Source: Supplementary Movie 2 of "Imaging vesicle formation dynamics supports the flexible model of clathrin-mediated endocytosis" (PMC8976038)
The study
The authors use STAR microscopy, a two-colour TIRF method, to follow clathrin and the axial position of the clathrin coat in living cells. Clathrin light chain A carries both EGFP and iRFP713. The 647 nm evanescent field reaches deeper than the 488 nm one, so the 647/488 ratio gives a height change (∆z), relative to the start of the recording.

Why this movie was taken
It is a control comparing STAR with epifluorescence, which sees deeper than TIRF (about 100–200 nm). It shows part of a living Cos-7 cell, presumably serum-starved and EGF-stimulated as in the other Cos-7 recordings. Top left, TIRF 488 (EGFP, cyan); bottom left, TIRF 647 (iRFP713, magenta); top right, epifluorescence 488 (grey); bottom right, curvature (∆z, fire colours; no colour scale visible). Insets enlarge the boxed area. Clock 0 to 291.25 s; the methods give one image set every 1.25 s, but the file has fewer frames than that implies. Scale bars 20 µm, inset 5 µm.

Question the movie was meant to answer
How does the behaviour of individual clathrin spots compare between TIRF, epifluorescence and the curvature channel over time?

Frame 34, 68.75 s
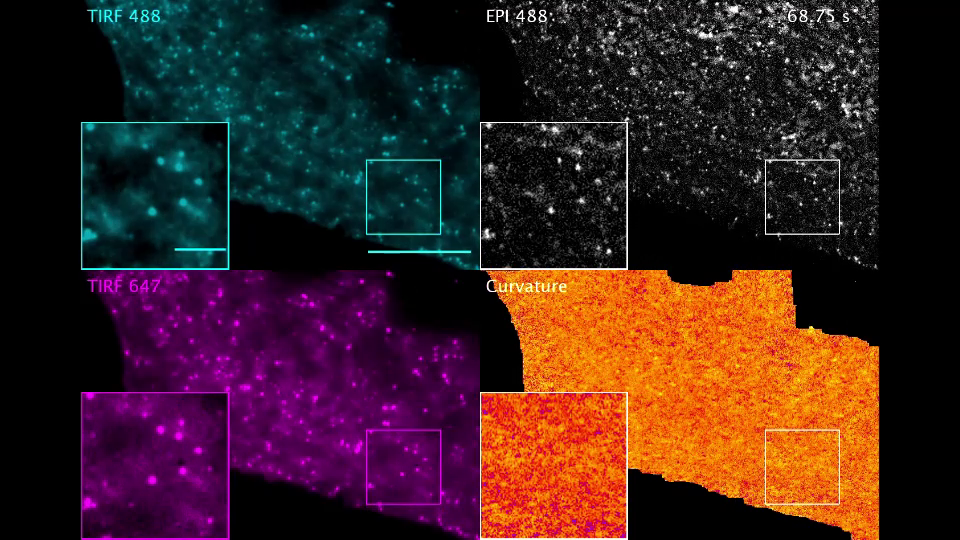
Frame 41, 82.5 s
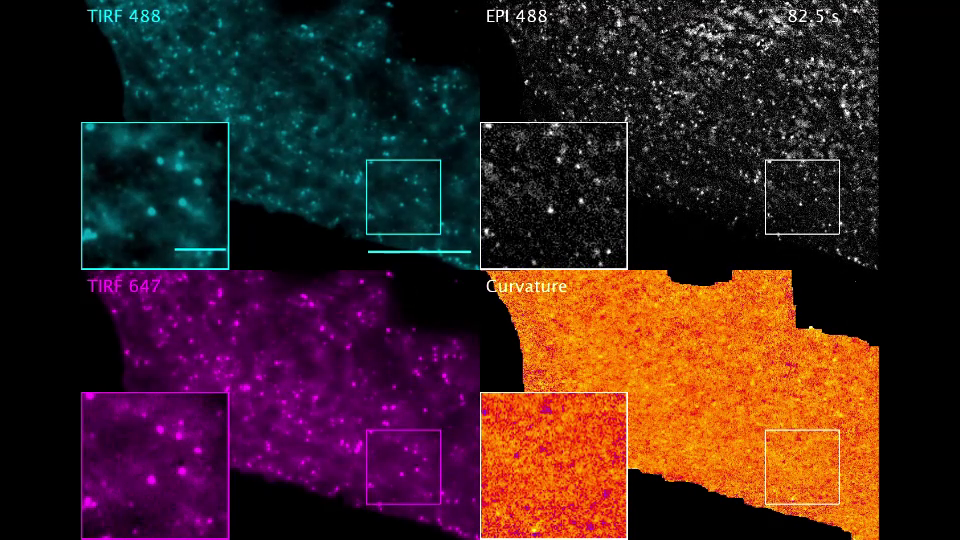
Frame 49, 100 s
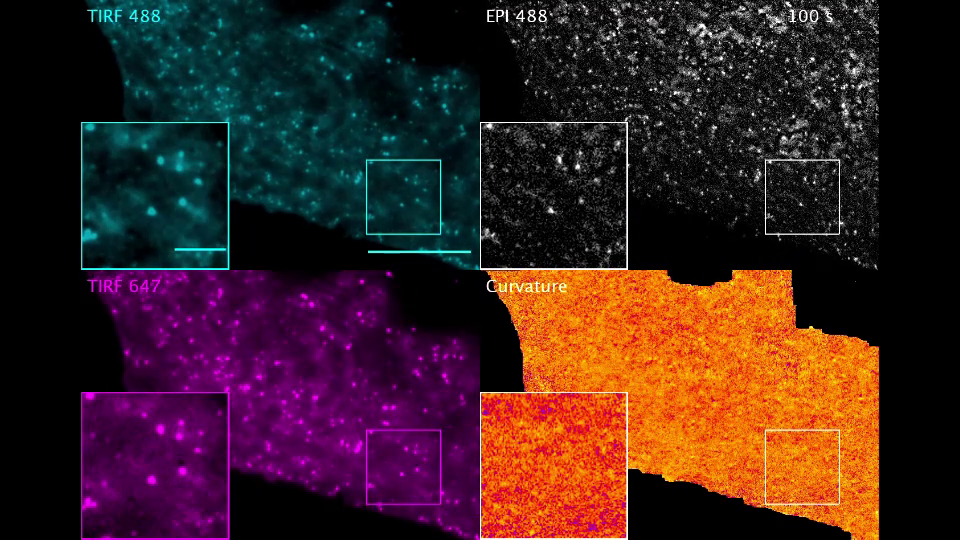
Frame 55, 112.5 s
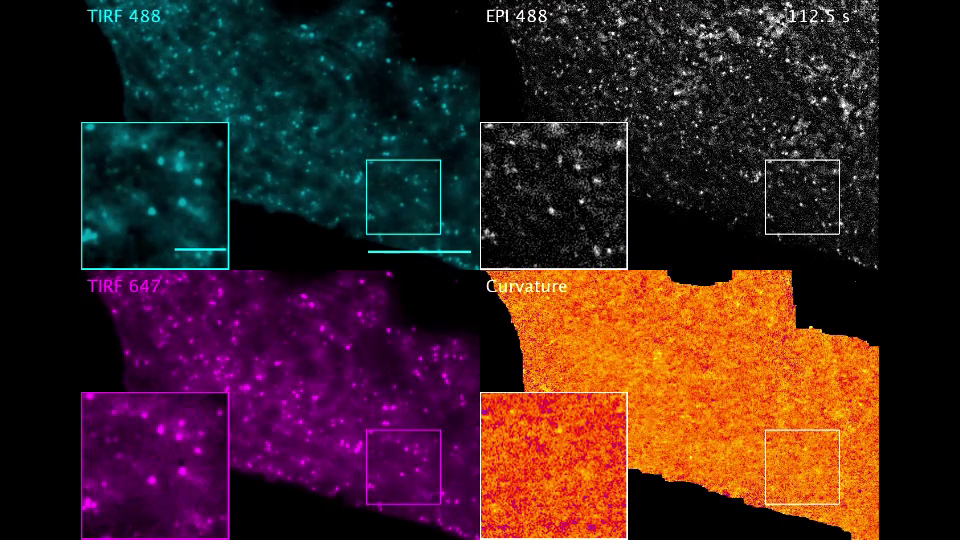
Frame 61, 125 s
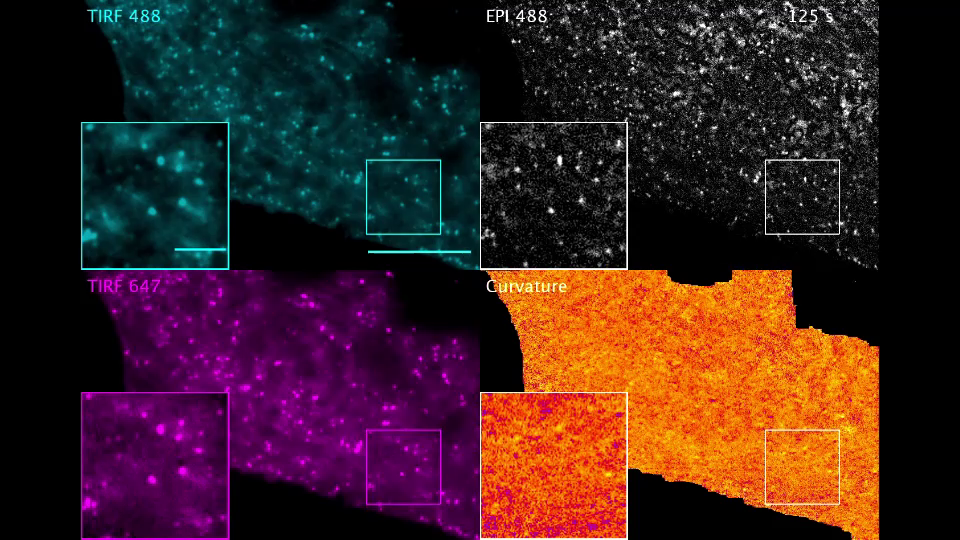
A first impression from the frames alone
A long-lasting coat holds a ∆z rise and gains clathrin signal in epifluorescence without leaving. The coat stays in both TIRF channels throughout. A point-like ∆z rise appears by about 69 s and lasts for minutes; epifluorescence dips at 112.5 s, nearly doubles by 125 s, stays raised and declines after about 212 s as ∆z weakens. Shared timing of ∆z and epifluorescence with steady TIRF suggests clathrin added on the cytoplasmic side: a stalled curved pit, a plaque with a pit at its edge, or a docked carrier. TIRF is near the display ceiling, so a real TIRF change could be hidden.

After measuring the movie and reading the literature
One lasting clathrin coat rises, then settles
One clathrin patch out of 98 that stay on the cell surface throughout this recording shows a height signal from about 65 to 210 s, gains deep-view clathrin signal about a minute after that began, and then settles back without leaving; what causes this cannot be settled from the movie.

Clathrin coats usually bend into vesicles and leave, or stay flat and disperse. The first reader picked a coat that did neither. I checked it as one coat in one cell.

The cause is untested. Raw intensities, AP2 or dynamin markers and EM are not available, and the one structural test I could run went against my first reading. I had thought the spot lengthens as a second pit forms beside it. Measured along its own axis and compared with all 98 persistent coats, it does not lengthen in TIRF (65 of 98 match or exceed it in 647, 74 of 98 in 488), and its lengthening in epifluorescence is ordinary (13 of 98). The vertical broadening seen in the inset may be a change of orientation.

What is seen is narrower. The coat stays in both TIRF channels for 291 s. Its local ∆z signal triples at 65 s and returns almost to baseline at 210 s, far outside spot-free positions, and it is the largest reversible ∆z rise of 98 persistent coats. It is compact and present in both inset and main panel. Other bright coats also drift in ∆z, by up to 15 units against 22 here.

Epifluorescence dips at 112 s and climbs to about 1.8 times the dip, or 52% over baseline, from 125 to 185 s. It starts a minute after ∆z, and 7 of 98 coats gain as much. TIRF is clipped in the core; in the flank 647 rises about 20% and 488 about 8%, an excess that 18 of 98 coats match.

Local bending or a pit within the patch remains the best option at about 35%, mainly because the authors show such an event in a larger lattice. A clathrin-amount effect in the ratio, and a deep carrier for the late burst, are close rivals.

In Movies 1 and 3 epifluorescence is absent, and sustained ∆z with steady 647 occurs at chance level (1 of 26, 1 of 57).

The paper excludes long-lived coats. Its figures that I viewed plot transient events; the peer-review file is the nearest precedent. Pits on or within plaques are known, and older nanometry found plaques moving inward only before dissolution. What is left as new is one small coat followed in ∆z and epifluorescence together. That is a lead rather than a result.

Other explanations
1) Clathrin amount leaking into the ratio. FOR: ∆z is ln of per-pixel 647/488 relative to the first 10 frames, with no local subtraction at the coat in the pipeline shown; across 249 spots ∆z follows 647 change (r 0.46), hardly 488 (0.15), partly built in since 647 is in the ratio. AGAINST: a 488/647 regression predicts 11-13 of A's 18-26 units, weakened by clipping; only 3 vanishing coats and they do not go clearly negative (-1.2). About 25%.
2) Deep carrier over the coat for the EPI burst, with ∆z separate. FOR: 60 s lag, fluctuating burst, EPI gain shared by 7 of 98 coats. AGAINST: EPI tracks 488 TIRF at A (r 0.60). About 20%.
3) One stalled or reversibly bent pit. FOR: sustained ∆z with coat present, and no TIRF lengthening. AGAINST: ∆z falls back without coat loss, unlike the pits in the source traces, where ∆z is lost with the coat. About 12%.
4) Drift, registration, bleaching, display, or the extreme of 98 noisy coats. FOR: A was picked by eye, other bright coats drift by 12-15 units. AGAINST: survives local subtraction, present in both panels, no dipole. About 8%.

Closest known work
Nearest: PMC8976038 (source, opened incl. peer review). Same probe, and Reviewer Data 3 shows the same kind of event; differs: a visibly larger structure and no EPI trace. Left as new: one smaller, persistent coat with ∆z and EPI followed together, EPI lagging.
Others opened in passages: PMC5511353, pits or vesicles on plaques in HeLa by 3D super-resolution, no single-coat height trace. PMC9576739, domes within large flat coats by platinum-replica EM, no time course. PMC2731173, TIRF/wide-field nanometry: plaques move inward abruptly only just before dissolving; here the signal lasts about 145 s and reverses. PMC5789089, pol-TIRF: bent structures essentially all acquire dynamin and proceed. PMC10802377, later STAR work; word search found no height analysis of persistent structures.

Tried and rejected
Unresolved second structure by lengthening: not supported (65 of 98 coats match or exceed A in 647, 74 of 98 in 488, 13 of 98 in EPI); my earlier statement that the spot lengthens and becomes round again is withdrawn. Shared ∆z/EPI onset: 65 vs 125 s; correlation 0.65 (shift p 0.027) reflects overlapping plateaus. EPI/TIRF ratio as a predictor of ∆z: median r 0.15 vs 0.025 for mismatched pairs; A 0.11 in the main panel, mid-rank, 0.60 in the inset. 647-over-488 flank excess as proof of height: 18 of 98 match or exceed A. Vanishing coats going negative: n = 3, not shown. Shift dipole: not seen. EPI flank step fit: unstable.

